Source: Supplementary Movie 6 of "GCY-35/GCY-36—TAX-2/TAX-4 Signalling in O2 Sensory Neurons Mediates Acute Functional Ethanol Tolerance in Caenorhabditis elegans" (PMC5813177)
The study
The authors test whether a cGMP signalling pathway in the oxygen-sensing neurons URX, AQR and PQR affects how worms respond to ethanol over time. They compare crawling speed with and without 500 mM ethanol in several genotypes.

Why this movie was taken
It is the no-ethanol control for the double mutant npr-1(ad609); gcy-35(ok769), which lacks normal function of a neuropeptide receptor and of a soluble guanylate cyclase subunit. Young adults (about 10 per assay in the methods), kept off food for 30 min, crawl on an agar plate without bacteria. A filter-paper ring (inner diameter 1.5 cm) soaked in copper sulphate confines them. Stereomicroscope greyscale view, no fluorescent marker; single panel with genotype and "Unreated" (untreated) printed on the first frame. Recorded at 1 frame per second, about 2 min, played 10 times faster. Whether this is the 10 or 30 min time point is not stated. No scale bar.

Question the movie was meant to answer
How do these double-mutant worms move, and how fast, when no ethanol is present?

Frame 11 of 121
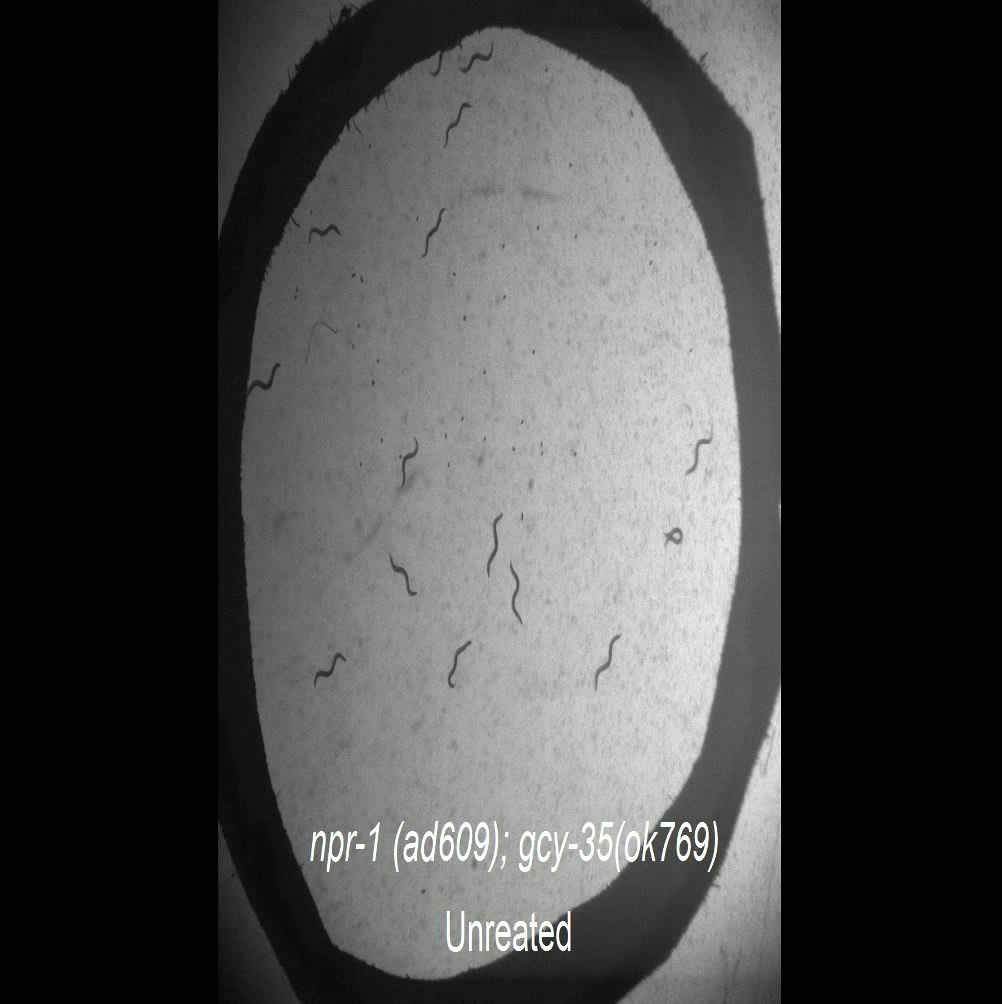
About fifteen adult worms appear to be in a crawling state, spread over bare agar rather than clumped. Most hold the S-shaped body wave that drives crawling, one is closed into a loop, probably a deep omega turn, and another has one end tightly hooked, perhaps a head bend. A single frame cannot give speed or direction. The field also looks stretched along one axis, which distorts apparent bend depth and speed.

In C. elegans generally, cholinergic motor neurons contract body-wall muscle on one side while GABAergic neurons relax the other. Stretch feedback passes each bend along the body, and command interneurons choose forward or reverse. Copper, sensed by neurons including ASH, repels worms and so confines them, although one animal here is touching the ring.

Oxygen sensing can modulate this circuit. In URX, AQR and PQR, GCY-35 works with GCY-36 to make cGMP when oxygen is high, opening TAX-2/TAX-4 channels. NPR-1 normally restrains the RMG hub that URX feeds; losing it causes fast crawling and clumping on food, and loss of gcy-35 counteracts much of this. This ethanol-free control asks whether the double mutant's motor system works normally, giving the baseline speed for judging ethanol's effect.

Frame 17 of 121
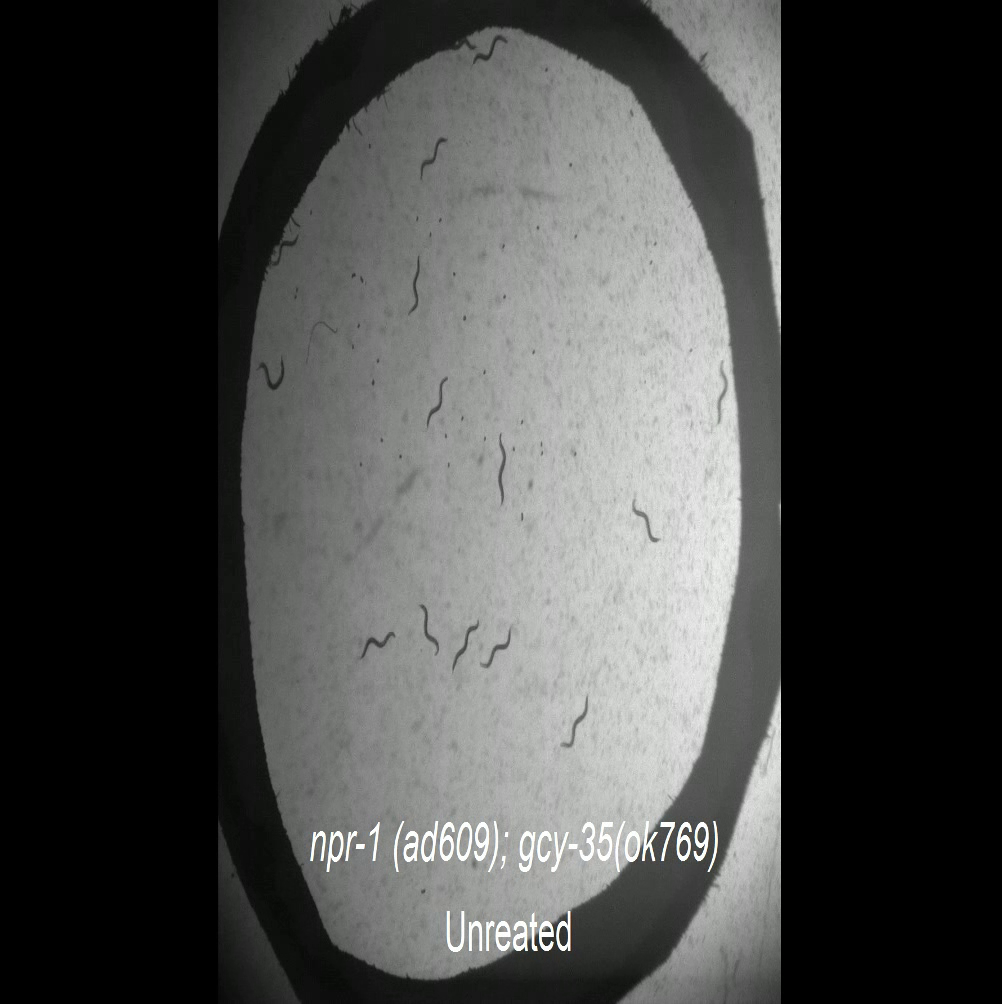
The double mutants' locomotor circuit is working at full cycle without ethanol: most worms pass bends along the body and advance about 0.9–1.5 mm, roughly one body length or a little more, if the ring is really round and 1.5 cm wide. The opening image is repeated once, so this took five to six seconds, or roughly 0.2–0.3 mm/s. That is within the usual off-food range for adults, so losing GCY-35 and NPR-1 function leaves basic crawling intact.

The looped worm uncurls through a V into an S and crawls off away from the nearby ring, supporting the omega-turn reading. The animal touching the ring withdraws and bends deeply, probably copper avoidance, in which ASH drives backward command interneurons. A neighbour meanwhile reaches the ring, so repulsion acts only at close range.

The hooked worm lags, creeping away from its hooked end at well under half the others' pace; that end is either its tail or the head of a slowly reversing animal. Four worms converge but stay separate, probably through crossing paths rather than aggregation. A faint curved line near the ring has not moved and is probably a track rather than a worm.

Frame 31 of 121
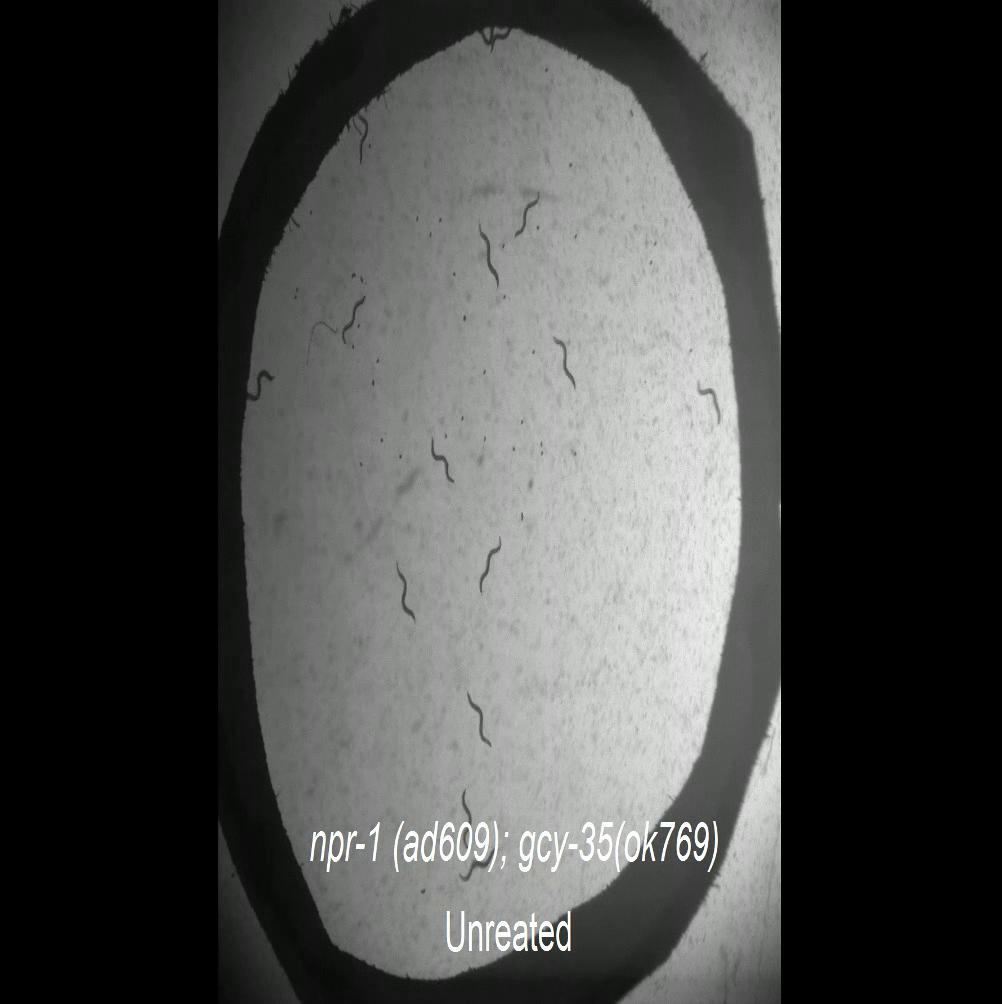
The double mutants keep crawling steadily and their meetings stay brief, which supports the crossing-paths reading. Of the four converging worms, two travel in opposite directions, lie against each other for a few seconds, then pass and separate, while the other two crawl off elsewhere. One of these is the worm that began hooked. It holds the same direction throughout, so it is probably crawling forward and the hook was its tail. A second pair higher in the arena also overlaps and parts. In other work, npr-1 mutants clump mainly on food and need GCY-35 to do so; without bacteria, this movie cannot test that suppression.

At the copper ring, avoidance is now clearer. The neighbour that had just reached the paper coils into a loop, straightens and leaves, then comes close to the ring again further along. Another edges back, hooks deeply and heads inward, as in a reversal followed by a sharp turn, probably through ASH and turning motor neurons. Not all leave: the animal that withdrew first returns to the same spot and keeps bending without gaining ground, and two worms linger in contact at the rim.

Freely crawling animals cover 0.20–0.25 mm/s over 14 s under the same ring assumption, showing no sign of fatigue; only the once-hooked worm is slower, at 0.1 mm/s.

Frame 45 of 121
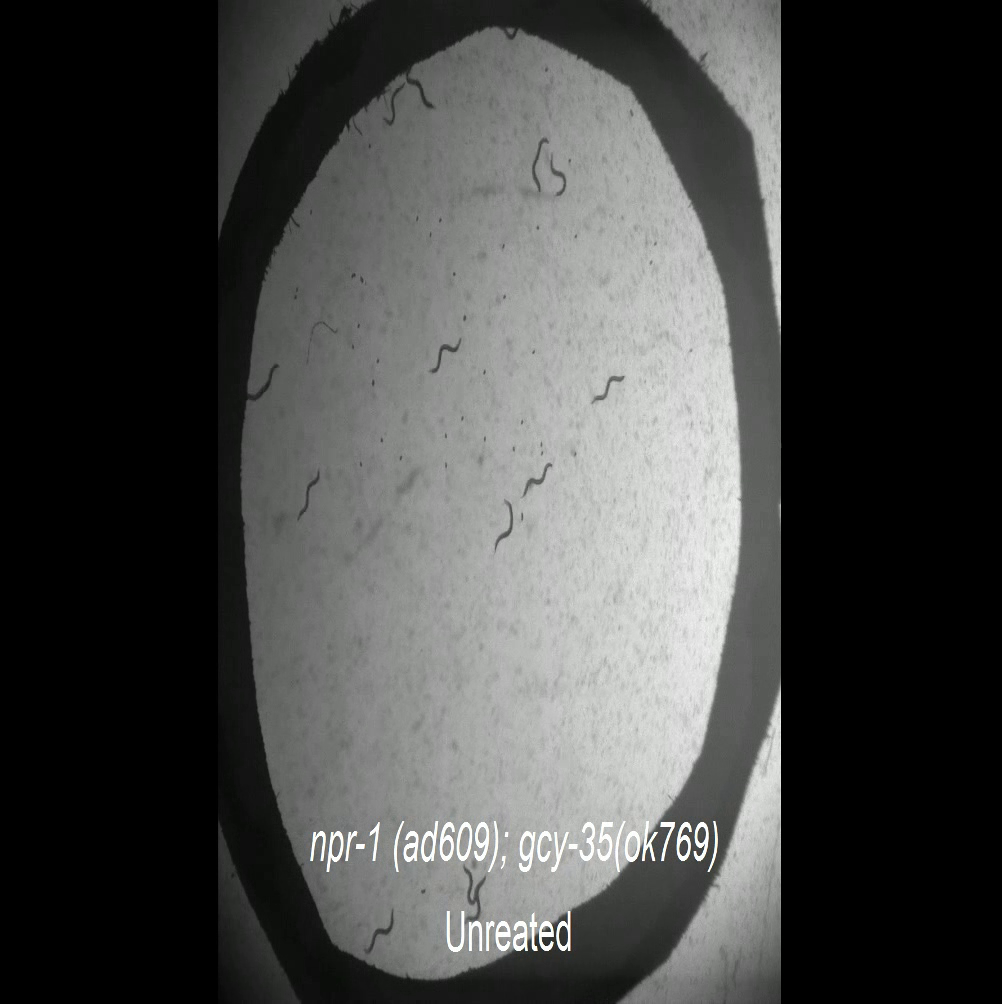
The double mutants are mostly in long forward runs, as is known for worms kept off food for tens of minutes, when reversals become rarer and animals disperse. Three freely crawling worms hold nearly steady courses for 14 s at roughly 0.2–0.27 mm/s under the same ring assumption, so baseline speed holds.

The circuit can still switch direction away from copper. One worm in the upper arena stalls, backs up several seconds later, then hooks deeply beside a worm arriving from behind. It starts backing before the two meet, so contact is an unlikely trigger. This looks like a spontaneous reversal leading into a turn, in which AVA would drive backward motor neurons, although a chemical cue cannot be excluded.

Encounters remain short: one of two central worms, the slow animal that began hooked, is touched for a few seconds as the faster one crawls past. At the rim, one animal crawls well inward, but another keeps bending in place, and the lingering pair has largely disappeared against or under the paper, so copper confines these worms imperfectly.

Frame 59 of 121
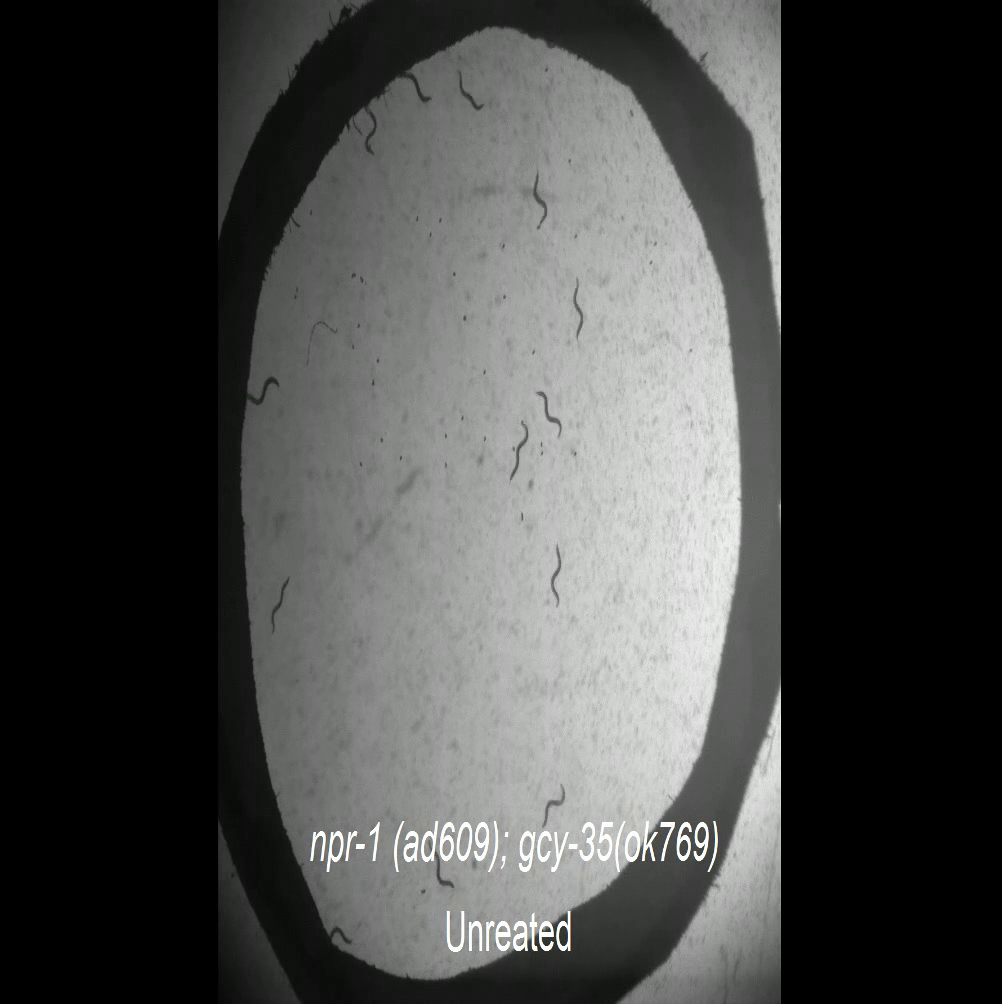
The double mutants stay mostly in forward runs, and contact does not necessarily interrupt them. Two mid-arena animals crawling in opposite directions lie side by side for a second or two, slide past and carry on, averaging about 0.2–0.25 mm/s under the same ring assumption. Touch or neighbour cues therefore did not visibly trigger reversal here.

Steering appears gradual: one worm bends its path by roughly a right angle while still moving, probably because head motor neurons bias the undulation to one side, with no omega turn visible. Speed varies between animals: a central neighbour, the same slow worm that began hooked, advances at only about 0.09 mm/s, hooking its leading end midway. Its pace has not risen since the first frames, so a baseline needs averaging over many animals.

The upper pair stays entangled for several seconds, then separates, as do two worms near the lower rim. At the ring, one animal still bends in place, while another crawls into the edge, showing again that copper does not always turn worms back before contact.

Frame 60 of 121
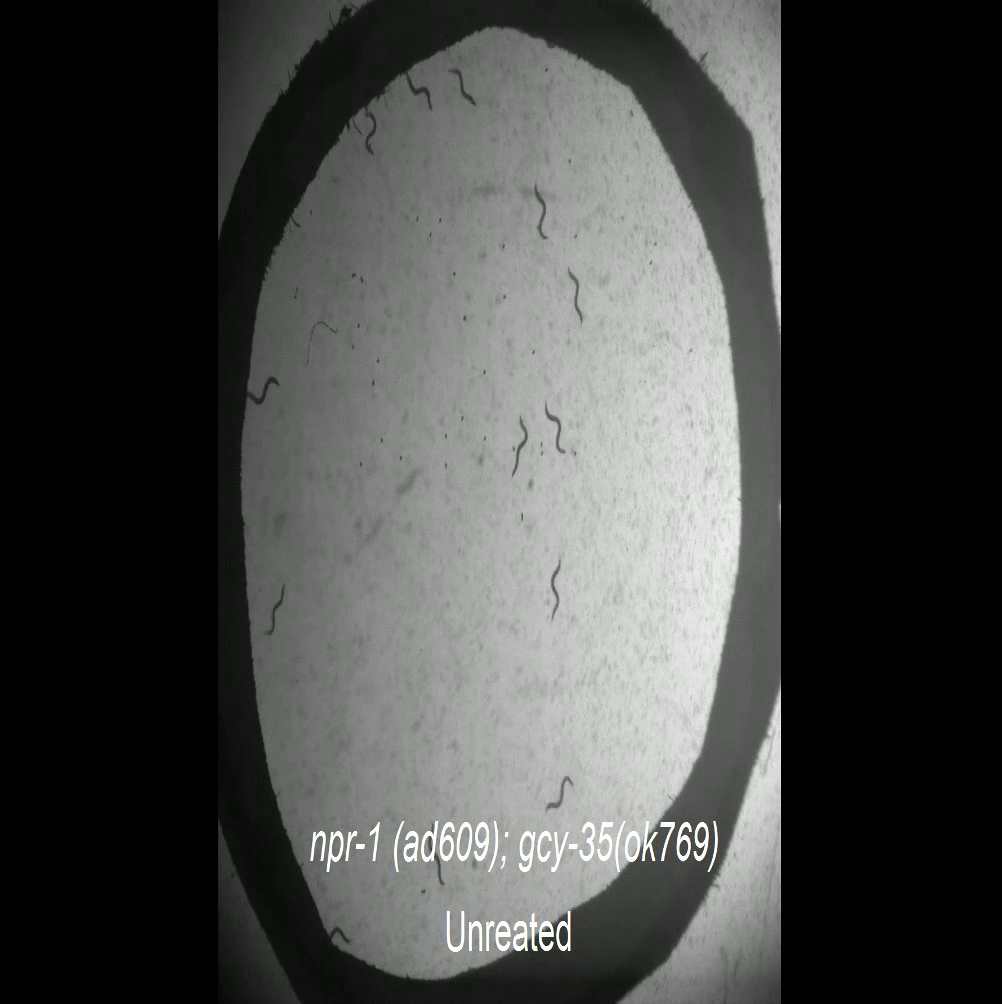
The double mutants' body waves grip the agar with little slip, so each bend is converted efficiently into forward movement. Over this one second, a mid-arena worm advances about 0.2 mm (same ring assumption) while its bends stay almost fixed on the agar. Each part of the body moves into the place just vacated by the part ahead, as the leading end swings into a new bend. That pattern fits bends passed backward from segment to segment, probably by stretch-sensitive motor neurons.

Its slower neighbour gains less than half that distance, yet its main bend also holds its place. Its lag therefore probably reflects slower wave propagation rather than lost traction, a distinction worth keeping when judging ethanol's effect on speed.

Two worms higher in the central arena crawl toward each other and roughly halve the gap between them, with no reversal yet. At the ring, several animals in contact with the paper barely move; one second is too short to call them arrested.

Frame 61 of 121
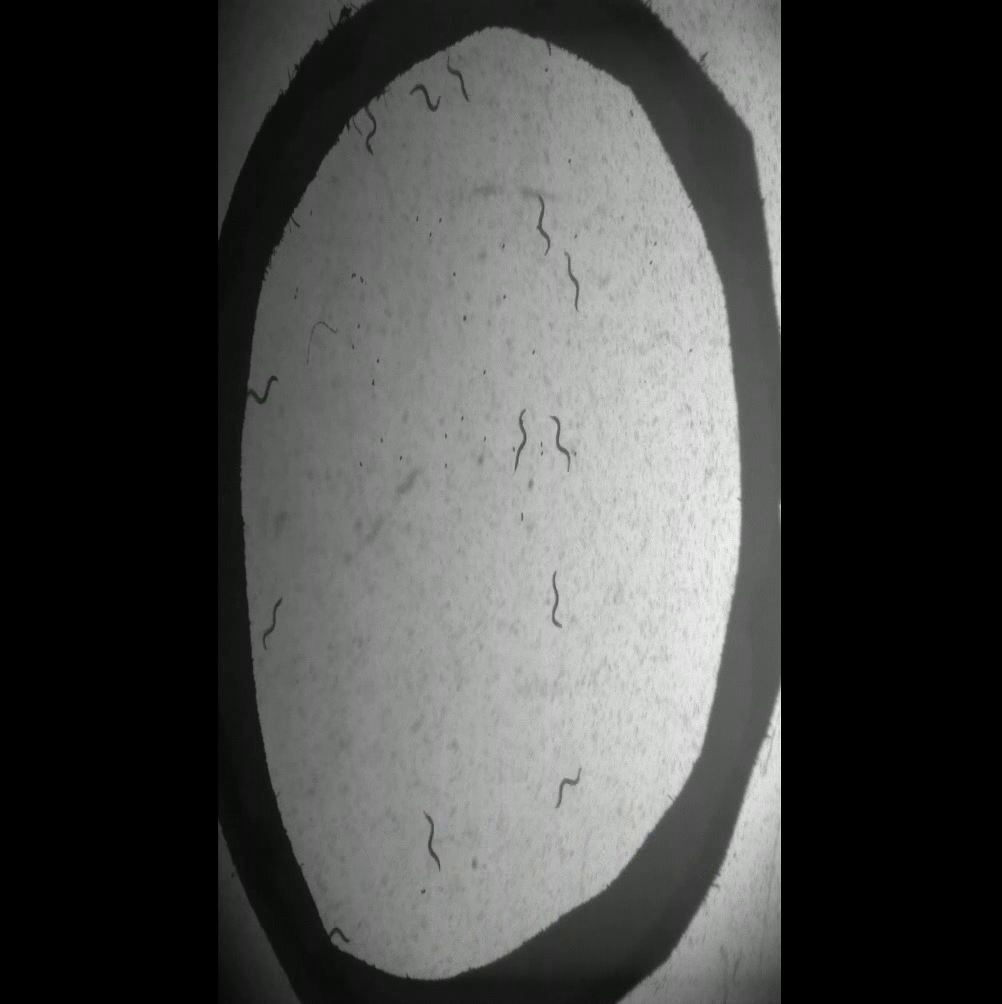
The double mutants repeat the same gait for another second, with head bending and wave propagation well coupled. A worm in the lower arena shows it best: its leading end swings from one side to the other, about half a bending cycle, while the bend behind it stays almost fixed on the agar and the tail is drawn out of its old hook into the path ahead. This supports the low-slip reading. Head motor neurons probably set each new bend, and body motor neurons pass it back.

Several freely crawling worms again advance roughly 0.2 mm (same ring assumption), including one heading inward from the lower rim. The mid-arena laggard still gains less than its neighbour. The two worms crawling toward each other are now level at their leading ends, side by side, and neither has reversed.

At the upper rim, one animal arches off the paper while its neighbour crawls toward it. Three others in contact hardly move, although one second cannot show lasting arrest.

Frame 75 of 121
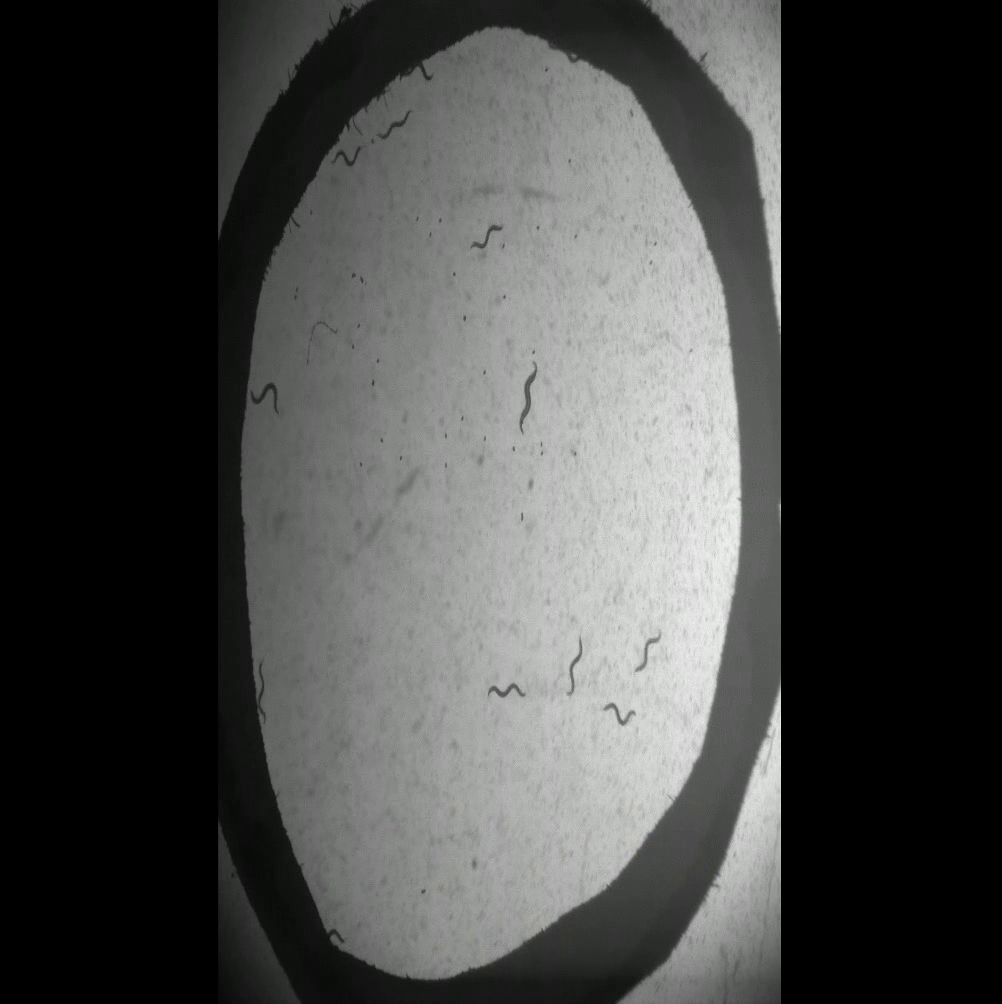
The double mutants' crawling circuit holds its forward rhythm through contact, though meetings can slow it. Two opposed worms in the upper arena slide past each other; one then bends its course sideways, while the other meets the slow mid-arena worm head-on and lies alongside it. That slow worm nearly stalls, while its former neighbour averages about 0.26 mm/s (same ring assumption), reinforcing the variation between individuals.

Lower down, a worm's leading end touches another's trailing half. It seems to slow for a few seconds without reversing, then both move apart. Touch probably causes a brief pause here, but a steering change would look similar. The worm from the lower rim curves gradually through roughly a right angle at about 0.23 mm/s, again without an omega turn.

At the upper rim, one worm pulls off the paper, curls into a tight loop and reopens, fitting copper-triggered reversal and an omega turn. Another crawls along the edge, and a third keeps bending in place, so responses to the barrier remain varied.

